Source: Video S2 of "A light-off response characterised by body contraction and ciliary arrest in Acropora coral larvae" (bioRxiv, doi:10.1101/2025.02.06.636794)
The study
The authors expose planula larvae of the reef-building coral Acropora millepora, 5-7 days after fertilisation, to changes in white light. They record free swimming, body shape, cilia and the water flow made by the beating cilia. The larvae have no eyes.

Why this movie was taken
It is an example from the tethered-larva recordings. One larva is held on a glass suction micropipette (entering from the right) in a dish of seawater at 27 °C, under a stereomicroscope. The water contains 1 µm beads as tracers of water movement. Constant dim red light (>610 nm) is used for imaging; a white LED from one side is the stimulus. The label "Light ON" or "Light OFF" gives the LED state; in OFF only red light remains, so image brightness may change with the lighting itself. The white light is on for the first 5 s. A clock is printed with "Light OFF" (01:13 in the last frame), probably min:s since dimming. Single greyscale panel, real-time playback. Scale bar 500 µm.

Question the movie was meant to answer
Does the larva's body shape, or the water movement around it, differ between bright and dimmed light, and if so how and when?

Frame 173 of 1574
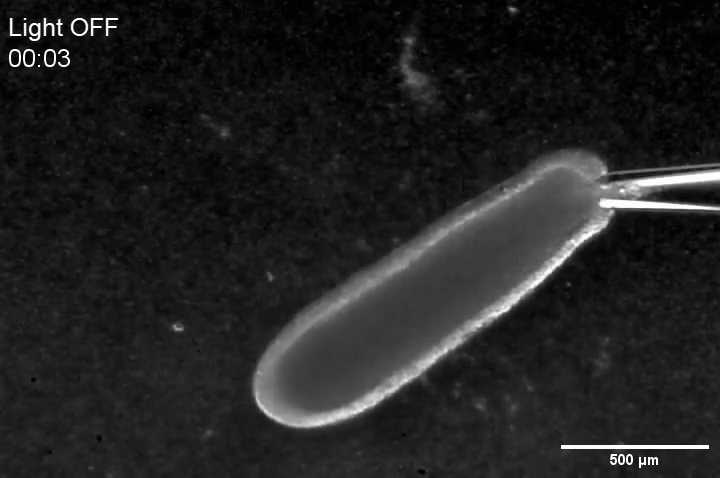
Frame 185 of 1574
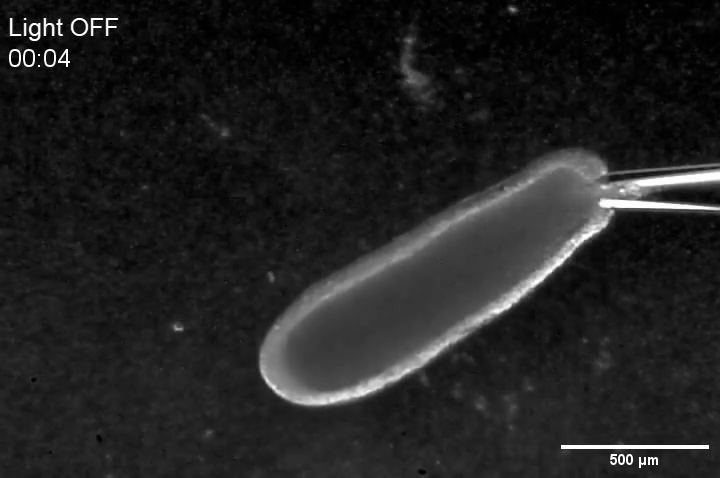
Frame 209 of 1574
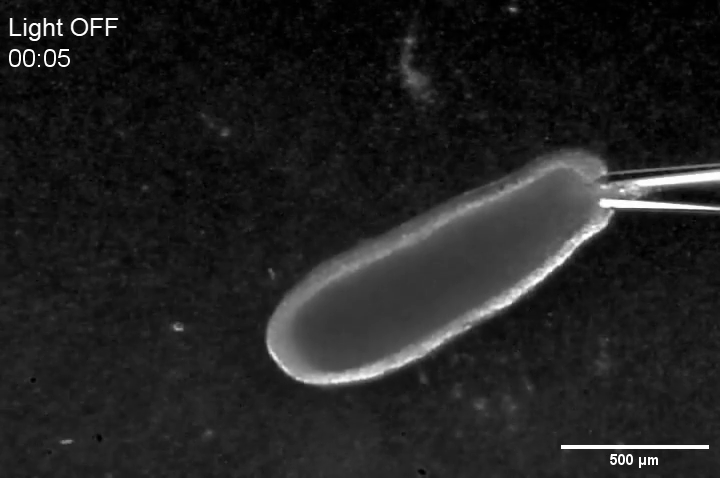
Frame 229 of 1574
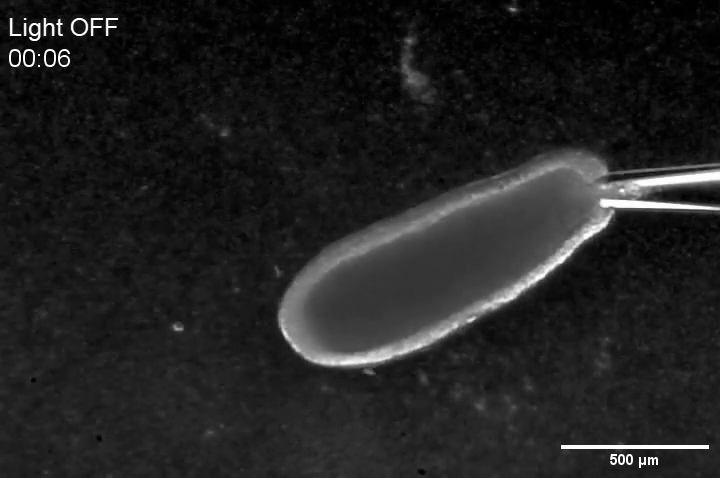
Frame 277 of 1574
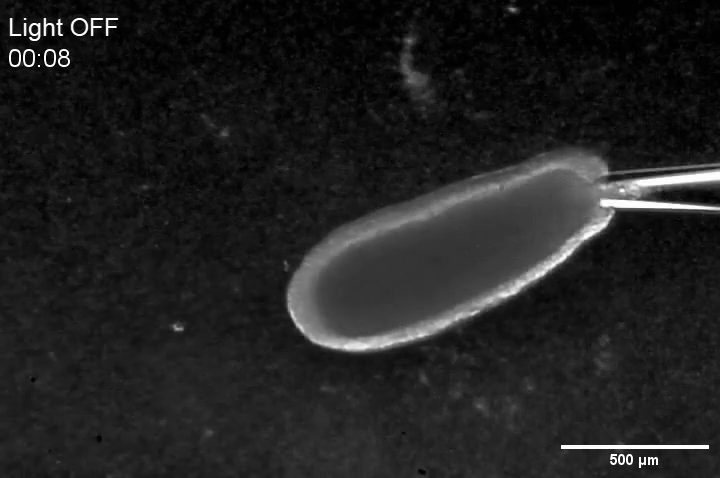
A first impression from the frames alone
Contraction leads and the ciliary current stops much later. Seen: the bend is clear by about 3 s while beads still stream. One particle passes the outer flank at about 1 mm/s at 5-6 s, yet inflow ends only near 42 s, when most shortening is finished. Inference: the contractile and ciliary effectors have different delays, so they may receive separate signals. Alternatively, contraction itself may suppress the cilia through mechanical or chemical feedback. Stopping cilia cannot be what triggers the shape change here.

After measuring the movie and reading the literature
Coral larva shortens before water flow fully stops
After the light is dimmed, this one coral larva starts to bend and shorten while its cilia still drive water at about 1 mm/s, and the last slow inflow ends only at about 42 s; the authors' own video caption already gives this order, and in the one other larva that could be compared most of the flow was lost before most of the shortening.

The causal claim, that contraction and cilia receive separate signals or that one stops the other, could not be tested: no movie contains a perturbation, or cilia and whole outline together. The strong form of the timing claim did not clearly repeat (0 of 1 testable movie).

In the movie itself the observation holds, in 1 of 1 larva. Length is constant for 2.5 s after dimming, then bend and shortening start together at about 2.6-3.1 s. Half the shortening is done at 12 s and 95% at 35 s. At 5-6 s a particle accelerates to 1.05-1.23 mm/s beside the body, while the body tip moves at under 0.08 mm/s, so cilia are still beating. Slow inflow towards the free end crosses zero at 42 s.

The 42 s figure is the end of a weak tail near 0.05 mm/s. The main loss of near-body motion, judged by bead correlation, falls at about 9-14 s, in the middle of the shortening. Comparing 3 s with 42 s sets the start of one process against the end of the other.

Video S3 is the only other movie with both signals, and it is mixed. On the left flanks flow falls below 30% by 5.2-5.4 s, before 5% shortening at 5.8 s. On the lower right flank flow lingers, recovers to 0.28 mm/s at 11.8 s, and falls below 30% only at 14.6 s. The body begins to widen at 3.2 s, as the first flow falls. In Video S4 aboral cilia arrest near 4 s with almost no local edge movement; in Video S5 edge movement coincides with the reported late arrest.

So complete ciliary arrest did not trigger the shape change in this larva, as the reader said. An early local arrest is not excluded, since the distant flow changes with the bend. Contraction suppressing cilia is not excluded either. Two loosely coupled outputs with similar delays and uneven run-down fit best.

The authors already report the order: the Video S2 caption gives contraction 'and later, all flow stops'. They describe patchy arrest at 4-43 s and regional decline over 5-15 s, and call the systems 'only loosely coupled'. The Nematostella study PMC13499137 argues for independent ciliary and muscular systems. What is left is the joint timing within a larva, from two animals with different flow measures. Plotting length and flow together for the six 2022 larvae would settle whether any order is fixed.

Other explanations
1. Contraction comes first and suppresses cilia mechanically or chemically. For: S2 order; main near-body decline falls during shortening; S5 edge movement at the time of arrest; in S3 the body is already widening (area +2% at 3.2 s, +5% at 3.8 s) when most flow falls, and lower-right flow lasts to 14.6 s. Against: S3 left-flank flow is lost before 5% shortening; S4 arrest with almost no local edge movement. Not excluded; about 18%.
2. Early local ciliary arrest comes first and is missed, and one-sided arrest swings the tethered body. For: the field left of the free end weakens and reverses at 2.4-4.5 s together with the bend. Against: length falls as well as angle; near-body bead motion is almost unchanged to 7 s. Complete arrest is excluded as trigger in this one event; local arrest is not. About 12%.
3. The late inflow is not ciliary (wake of the retreating body, convection or drift). For: only about 0.05 mm/s after 20 s; a drift of about 0.02 mm/s persists after 45 s. Against: it exceeds tip speed for most of this time and points to the larva until 42 s. Affects only the 42 s end point; about 20% for the tail. The same doubt applies to the lingering lower-right flow in S3, where the body is turning.
4. Lighting or segmentation artefact: rejected; outline and angle are steady for 2.5 s after the brightness change.

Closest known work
Nearest: PMC13245902 (opened), the published version of the source: same larvae and the same loose-coupling idea. Left as new: only a within-larva timing of shape against flow (S2: 5% shortening at 3.3 s, inflow to 42 s; S3: mixed by flank).
PMC13499137 (opened): Nematostella planulae; proposes independent ciliary and neuronally controlled muscular systems; MgCl2 leaves ciliary beat frequency unchanged and uncouples shape from speed. Same separation of effectors; different species, no light-off timing.
PMC7572417 (passages read): Acropora tenuis; swimming falls about 10 s after a light step-down; same trigger and time scale, no body-contraction passage was returned.
PMC5531833 and PMC6294549 (not opened; abstracts): Platynereis ciliary arrest circuits, and a startle that closes cilia and raises parapodia simultaneously; contrast case of tight coordination.

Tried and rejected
Tests the mechanism needs and that cannot be run here: high-speed cilia and whole outline in one larva; blocking contraction or cilia; one flow measure applied to both S2 and S3 (S3 is available only as a colour map, S2 only at every third frame). 
My first reading that S3 shows the opposite order overall was narrowed after measuring four flanks. 
Grid PIV near the body gave too-low speeds, because 20-50 px per kept frame is too much for faint beads. Tracking of fast spots did not clearly beat shuffled frames above 0.4 mm/s. The first particle pick locked onto scale bar and clock, redone masked; links after frame 226 are false and ignored. The S5 activity index is dominated by edge motion and contrast. The S4 index changes level at the light switch with camera gain, so only its drop within red light is used. The brightness step is excluded as cause of the shape change.

